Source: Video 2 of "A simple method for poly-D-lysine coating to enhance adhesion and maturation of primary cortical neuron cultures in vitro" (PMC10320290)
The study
The authors grow cortical neurons from C57bl/6J mouse embryos (E15.5-E17) on glass coverslips where poly-D-lysine (PDL) is either simply adsorbed or covalently grafted through a silane layer, and compare the cultures by microscopy, patch clamp and calcium imaging.

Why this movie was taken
It is one of a pair of calcium recordings, one per coating. From the file order this should be the grafted coating (PDL at pH 9.7, 5 µg/ml) and Video 1 the adsorbed one (pH 6, 20 µg/ml), but no label in the frames confirms this. Neurons were infected on day 2 in vitro with an AAV carrying the calcium sensor GCaMP6s under the hSyn promoter, and filmed on day 9 with a FITC filter set, with no stimulus described. Single panel, shown in grey: brighter means higher calcium, although resting brightness also differs between cells. The frame interval is not stated, and no clock or scale bar is visible in the frames.

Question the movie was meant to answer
What spontaneous calcium activity, if any, do neurons on this coating show, where and how often, for comparison with the other coating?

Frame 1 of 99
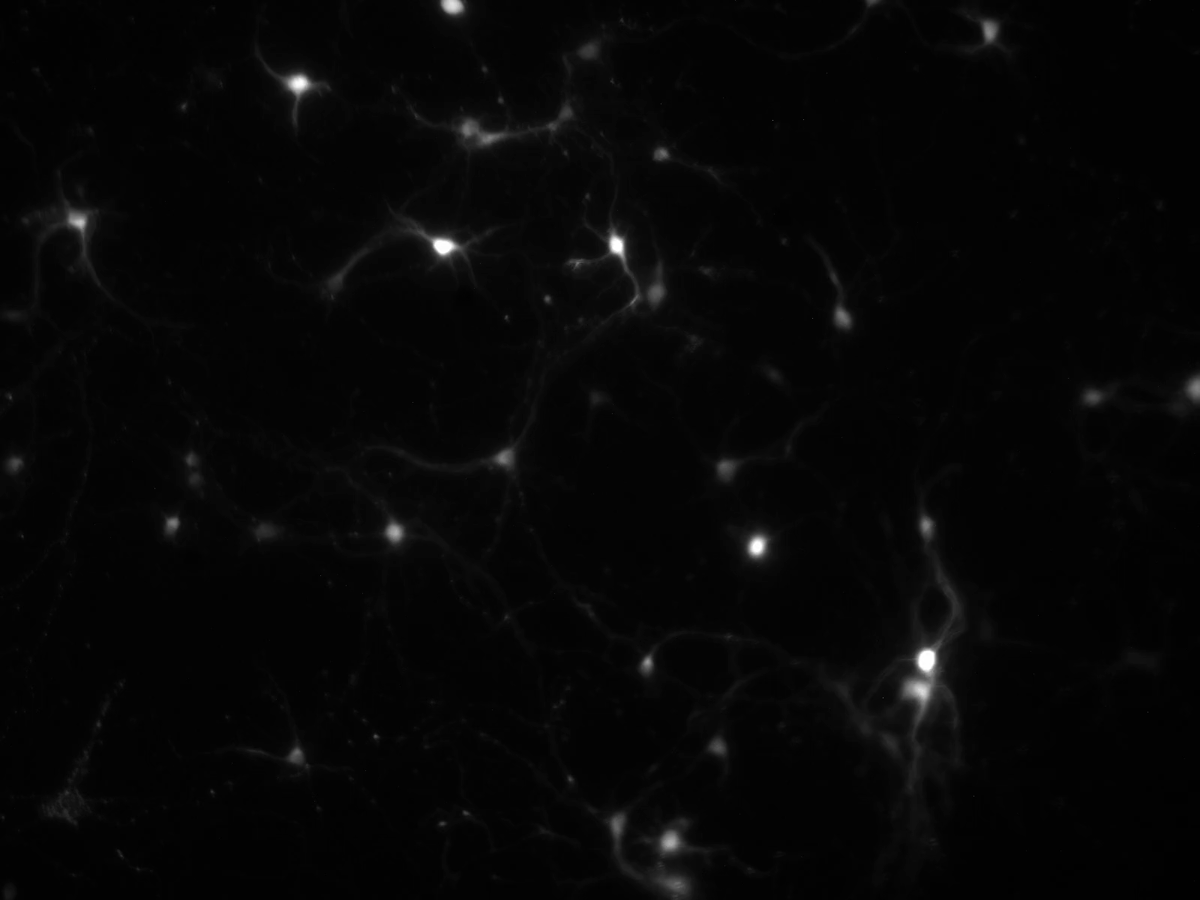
These are embryonic mouse cortical neurons, nine days in culture, that have attached to poly-D-lysine, grown neurites and begun to contact one another. When such a neuron fires, voltage-gated calcium channels open and, at excitatory synapses, NMDA receptors add calcium. GCaMP6s binds it and brightens, lagging the spikes and fading over a second or more as calcium is pumped out. In other cortical cultures, recurrent excitation at about this age starts to turn scattered firing into network-wide bursts. With no stimulus described, the recording tests whether these neurons have reached that stage, or fire singly or not at all.

At this moment the labelled network is sparse: separate somata, many with tapering, branching neurites, some of which run as far as neighbouring cells. hSyn restricts the sensor largely to neurons, so glia and uninfected neurons probably go unseen. A few somata far outshine the rest, including one in the paired group with bundled processes and a round one with almost no visible neurites. One frame cannot separate firing from high sensor expression, or from sustained calcium overload in an unhealthy cell. Beaded, speckled processes at the lower left may be thin varicose axons or degenerating neurites. Most cells are dim, so no network-wide burst is evident, but only changes over time can establish activity.

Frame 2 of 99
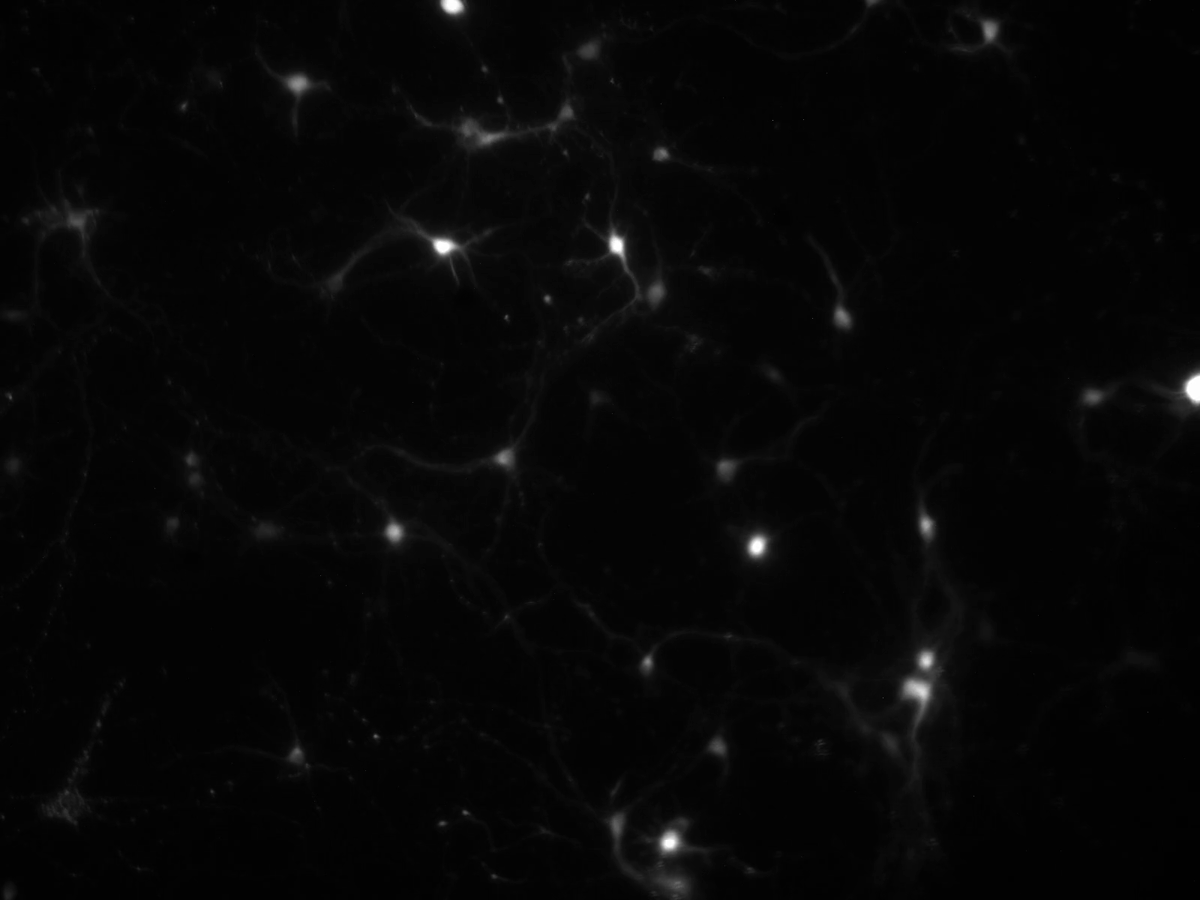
The change from frame 1 to frame 2 is too widespread, and runs in too many directions at once, to be read as activity. Unconnected neurons switch within one frame: the upper soma of the pair, the small upper-left neuron, the far-left neuron and two dim somata toward the left all drop, while the right-edge neuron goes from dim to near saturation and the bottom neuron brightens. A network event would push many cells the same way, and GCaMP6s should release calcium gradually, so neurons that had just fired would fade over several frames. The companion recording, from a different field, breaks at the same point. Frame 1 therefore probably belongs elsewhere in the recording.

Frame 2 is the safer starting state. The right-edge neuron is already near saturation with its proximal neurites lit, which suggests recent or sustained firing. The bottom neuron and the bright multipolar and central neurons are also bright, the upper soma of the pair is moderate, and the far-left, upper-left and upper-centre neurons are dim. The round, nearly neurite-free cell is as bright as before, leaving high expression or calcium overload as explanations.

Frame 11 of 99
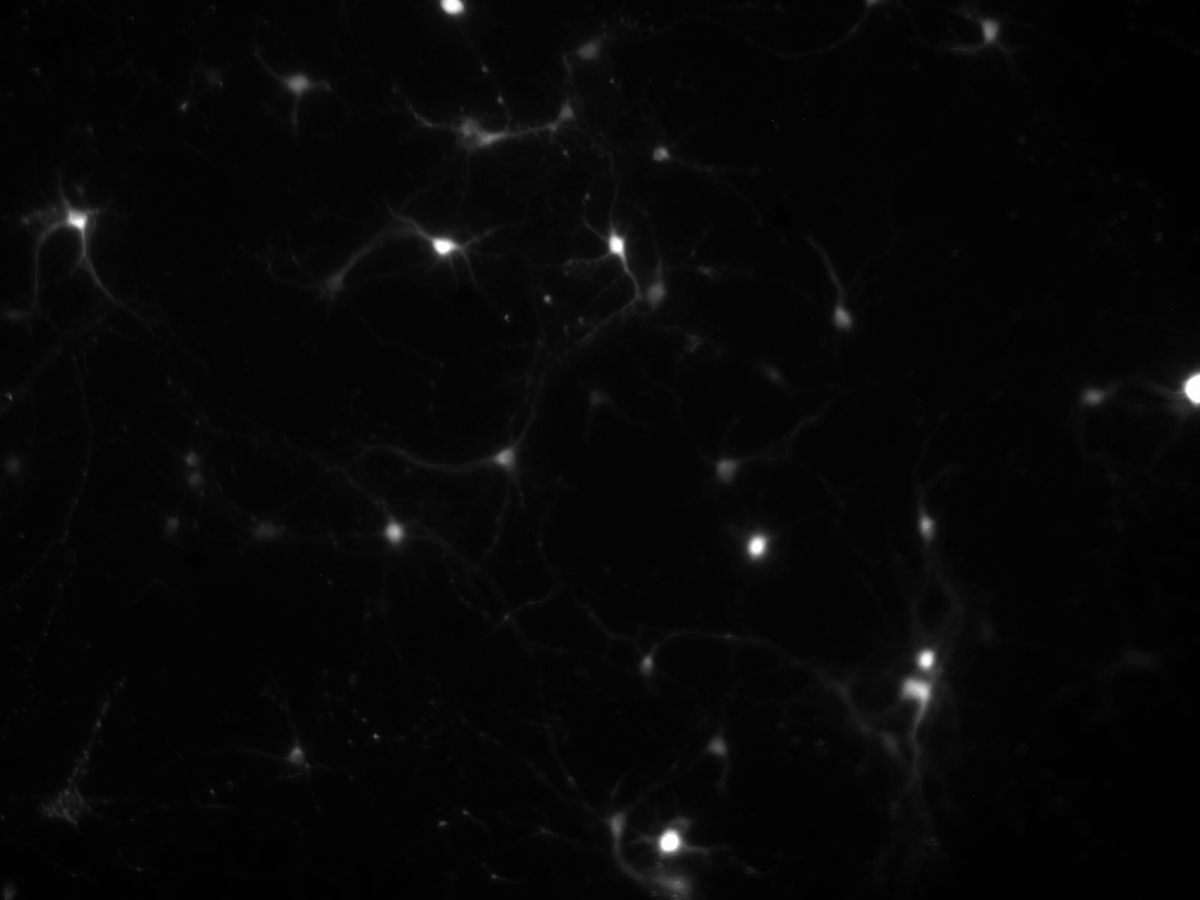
Several neurons fire separately over these frames, led by the multipolar neuron at the far left. It holds a dim baseline to frame 9, then its soma and the dendrites curving away from it brighten together at frames 10–11. That abrupt rise throughout the cell fits a burst of action potentials invading the dendrites and opening voltage-gated calcium channels. A synaptic input confined to one branch would be expected to light only that branch.

The bottom neuron, already bright, climbs slowly and then jumps at frames 9–10, with a gain in its short neurites, so spikes probably add to calcium that was still raised. The triangular neuron brightens modestly to about frame 9 and falls back by frame 11, and the upper soma of the pair creeps upward without its looping processes. These rises are staggered and most labelled cells stay steady, which argues against a network burst; intrinsic excitability and input from unlabelled neurons cannot be told apart.

The right-edge neuron stays near saturation, but its proximal neurites brighten and dim again around frame 8, which suggests repeated firing rather than fixed overload. The round, nearly neurite-free cell is unchanged.

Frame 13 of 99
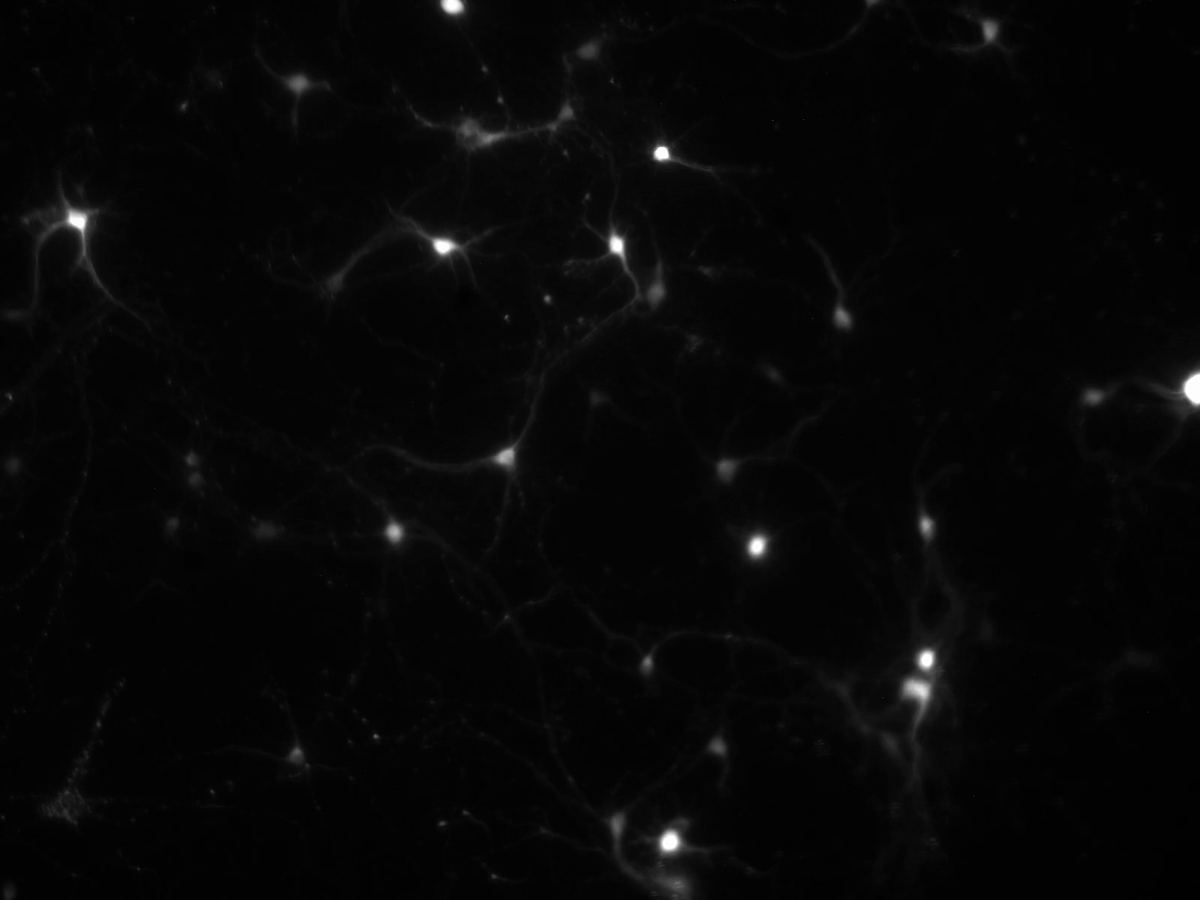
A second group of neurons now fires within two frames. A small, previously dim cell at the upper centre starts to brighten at frame 12 and is close to saturation by frame 13, its single clear neurite lighting up along with the soma. That staged rise fits a train of spikes adding calcium faster than pumps remove it, though GCaMP6s's own slow rise probably contributes. The triangular neuron lower in the centre brightens more modestly at frame 13, in its soma and the long process ascending from it.

The far-left neuron joins them. Its dendrites fade at frame 12 and then, with the soma, become brighter than before at frame 13. Decay cannot add signal, so this is a new burst about two frames after the last. The right-edge neuron's proximal neurites also gain some signal.

With these cells rising almost together, shared or relayed synaptic input becomes a reasonable guess, but no labelled connection between them is evident and chance overlap remains plausible. Most other neurons hold steady, so this is still not a network burst.

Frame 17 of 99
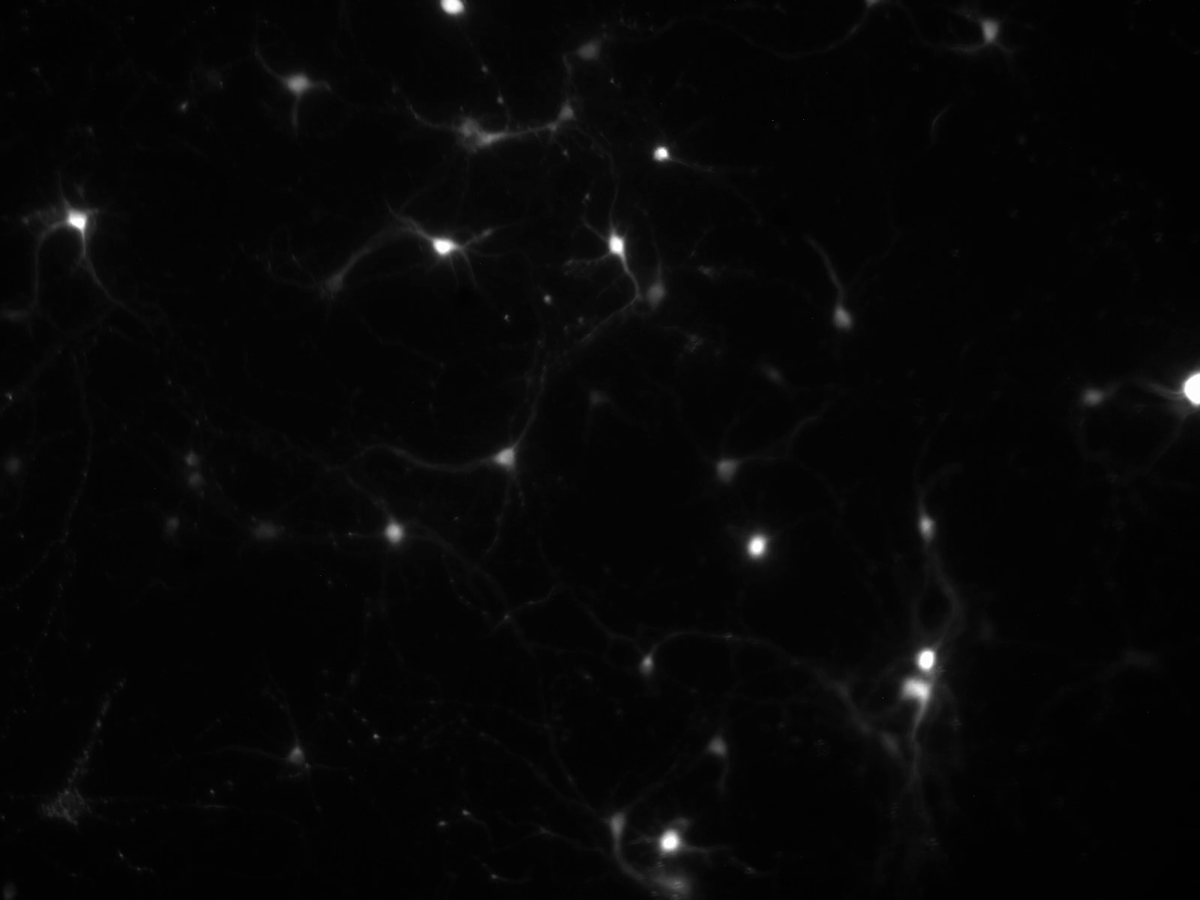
The small upper-centre neuron recovers while the far-left neuron keeps bursting. In the upper-centre cell, soma and neurite fade over these frames, so its near-saturated signal was a transient rather than a lasting overload; pumps and Na⁺/Ca²⁺ exchangers are probably clearing the calcium while GCaMP6s slowly releases its own.

The far-left neuron's dendrites lose about half their signal by frame 15, then brighten again with the soma at frame 16, the third rise in about six frames. Between bursts the dendrites fade much more than the soma, as expected if thin processes, with more membrane per volume, clear calcium faster. The right-edge neuron's proximal neurites peak at frame 14 and then fade, so it too has probably fired again on top of high calcium.

At frame 17 the upper soma of the pair and the looping processes above it begin to brighten, and the small upper-left neuron gains a little signal.

A short, faint neurite segment appears at the upper right from about frame 14 without a matching soma rise. It may be a local calcium signal or part of an axon whose soma lies out of view, but drifting material is not excluded. Activity remains scattered.

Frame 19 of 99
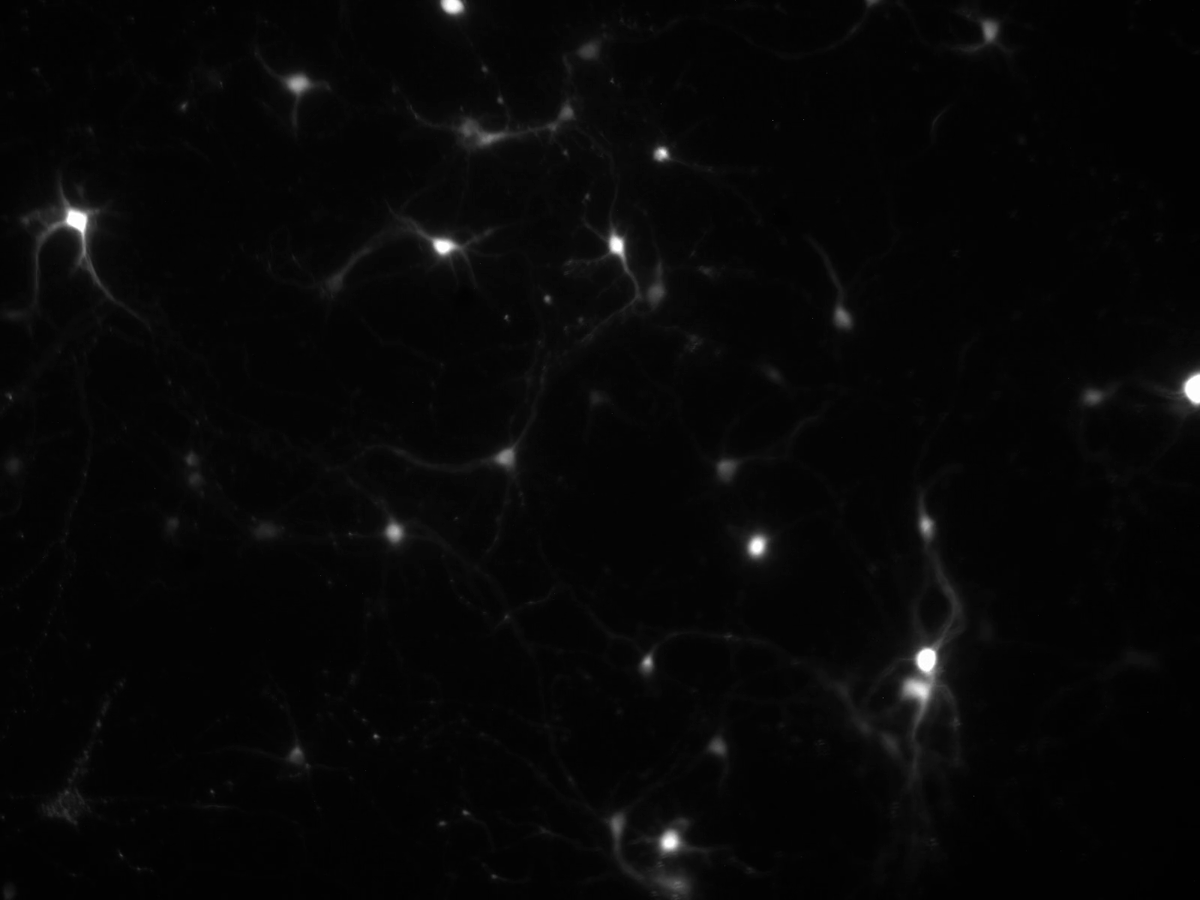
The far-left neuron fires again before its last transient has cleared. Its soma and the dendrites curving away from it are flat at frame 18, then brighten together at frame 19, so new calcium rides on what remained. This is its fourth whole-cell rise, two to three frames after each of the others (about frames 11, 13, 16 and 19). Such a run fits repeated spike bursts separated by brief partial recovery, and makes steady calcium overload unlikely in this cell.

The upper soma of the pair is now firing strongly. It and its looping processes began to brighten at frame 17 and are much stronger by frame 19, while its partner changes little. The far-left cell and the pair lie far apart and the pair's rise starts earlier, so common drive is possible but coincidence is equally plausible.

The small upper-left neuron shows a weak rise of soma and neurites around frame 18, and the small lower-centre soma gains a little, so both may fire a few spikes. The small upper-centre neuron keeps recovering, and the right-edge neuron's neurites dim although its soma stays near saturation. Firing remains cell by cell.

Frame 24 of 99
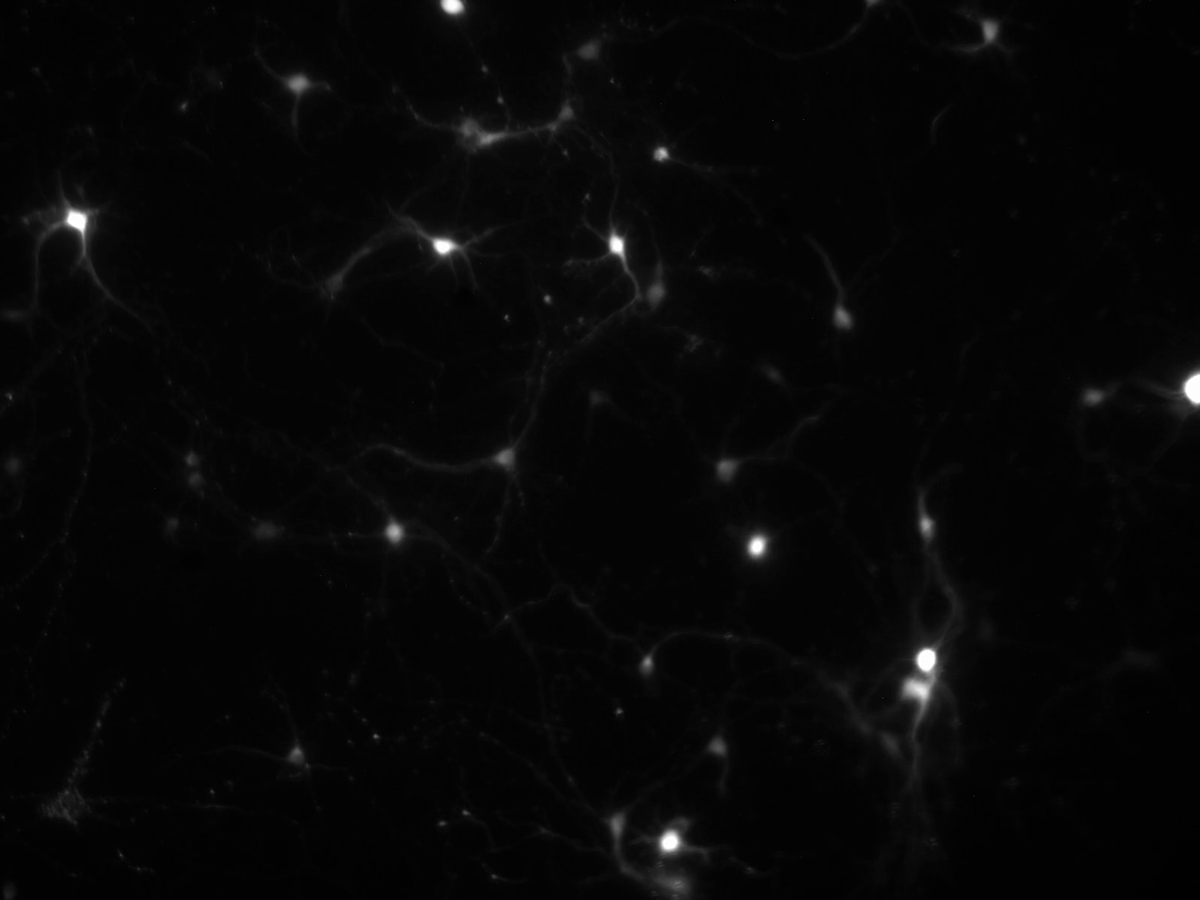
Two neurons fire again while the pair starts to recover. The bottom neuron, which had been dimming, turns at frame 22: its soma brightens abruptly and its short neurites gain signal and stay lit to frame 24, so it has probably started a new spike burst. The far-left neuron's dendrites fade to frame 22, then brighten once more at frame 23 before fading, which extends its run of bursts at intervals of two to four frames. Its soma stays bright throughout, partly because near-saturation hides change there.

The upper soma of the pair also remains bright as its looping processes dim, apart from a small rebound at frame 22, so its firing is probably slowing. The right-edge neuron's proximal neurites regain a little signal at frame 24, suggesting renewed modest calcium entry; its saturated soma cannot confirm this. The small upper-centre neuron continues toward its dim baseline.

The bottom and far-left rises come a frame apart, but the cells are distant and neither is followed by a spreading rise among labelled neighbours. Any synaptic coupling was too weak to recruit them visibly, though subthreshold input or a few isolated spikes could go undetected.

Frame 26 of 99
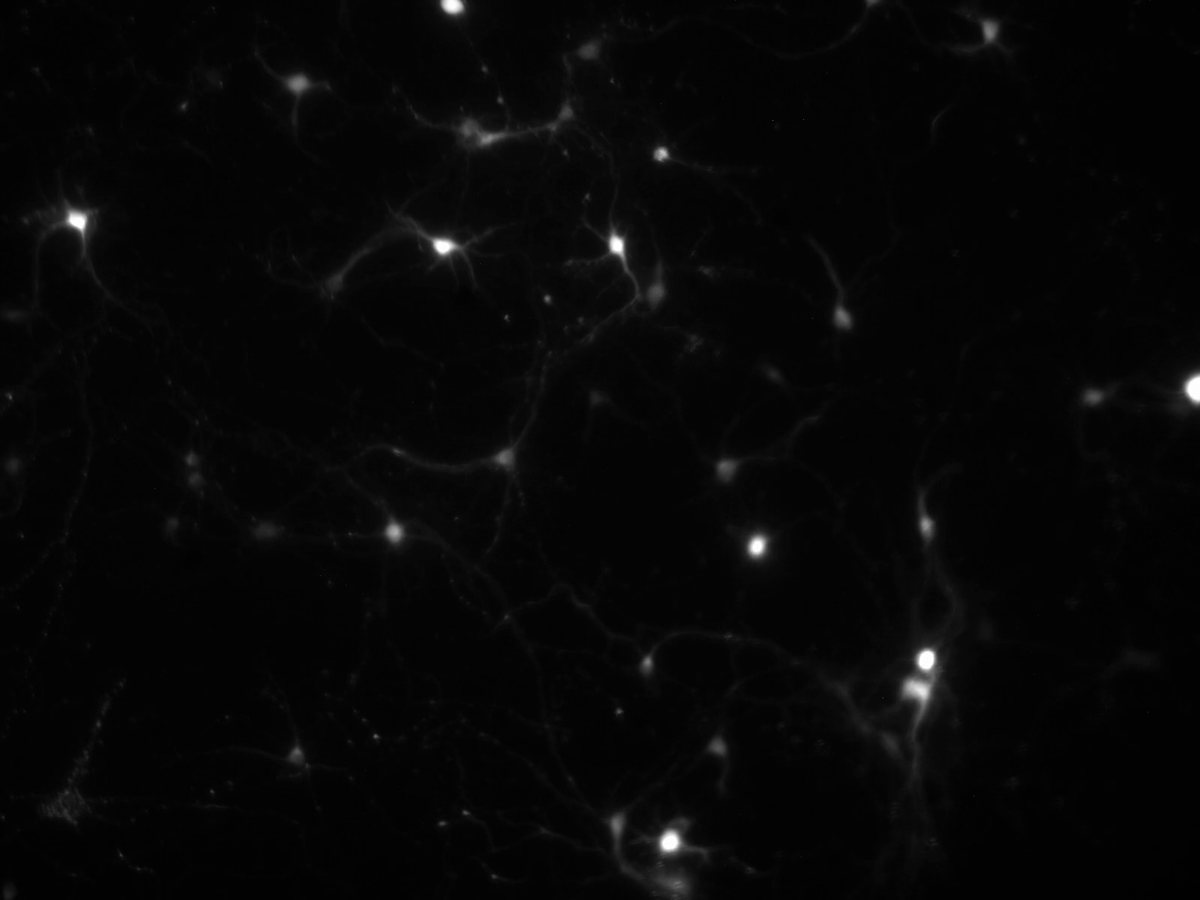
The network moves toward a quieter, recovering phase, with no labelled neuron starting a new whole-cell transient from rest. The upper soma of the pair stays near saturation while the looping processes above it keep fading, and its partner barely changes. The far-left neuron's dendrites dim further and its soma now loses signal too, so its run of bursts is probably ending throughout the cell.

The bottom neuron is the exception: its soma stays near saturation and its short neurites gain a little more, as expected if it goes on firing. The right-edge neuron's proximal neurites fade at frame 25 and again at frame 26. If their small gain at frame 24 was real calcium entry, it was brief and did not start sustained firing; the saturated soma still hides the cell's overall level.

A small spot on the triangular neuron's leftward process roughly doubles in brightness at frame 25 and holds at frame 26 without a somatic rise. This could be local calcium entry at a synapse or varicosity, although a particle touching the process would look similar.

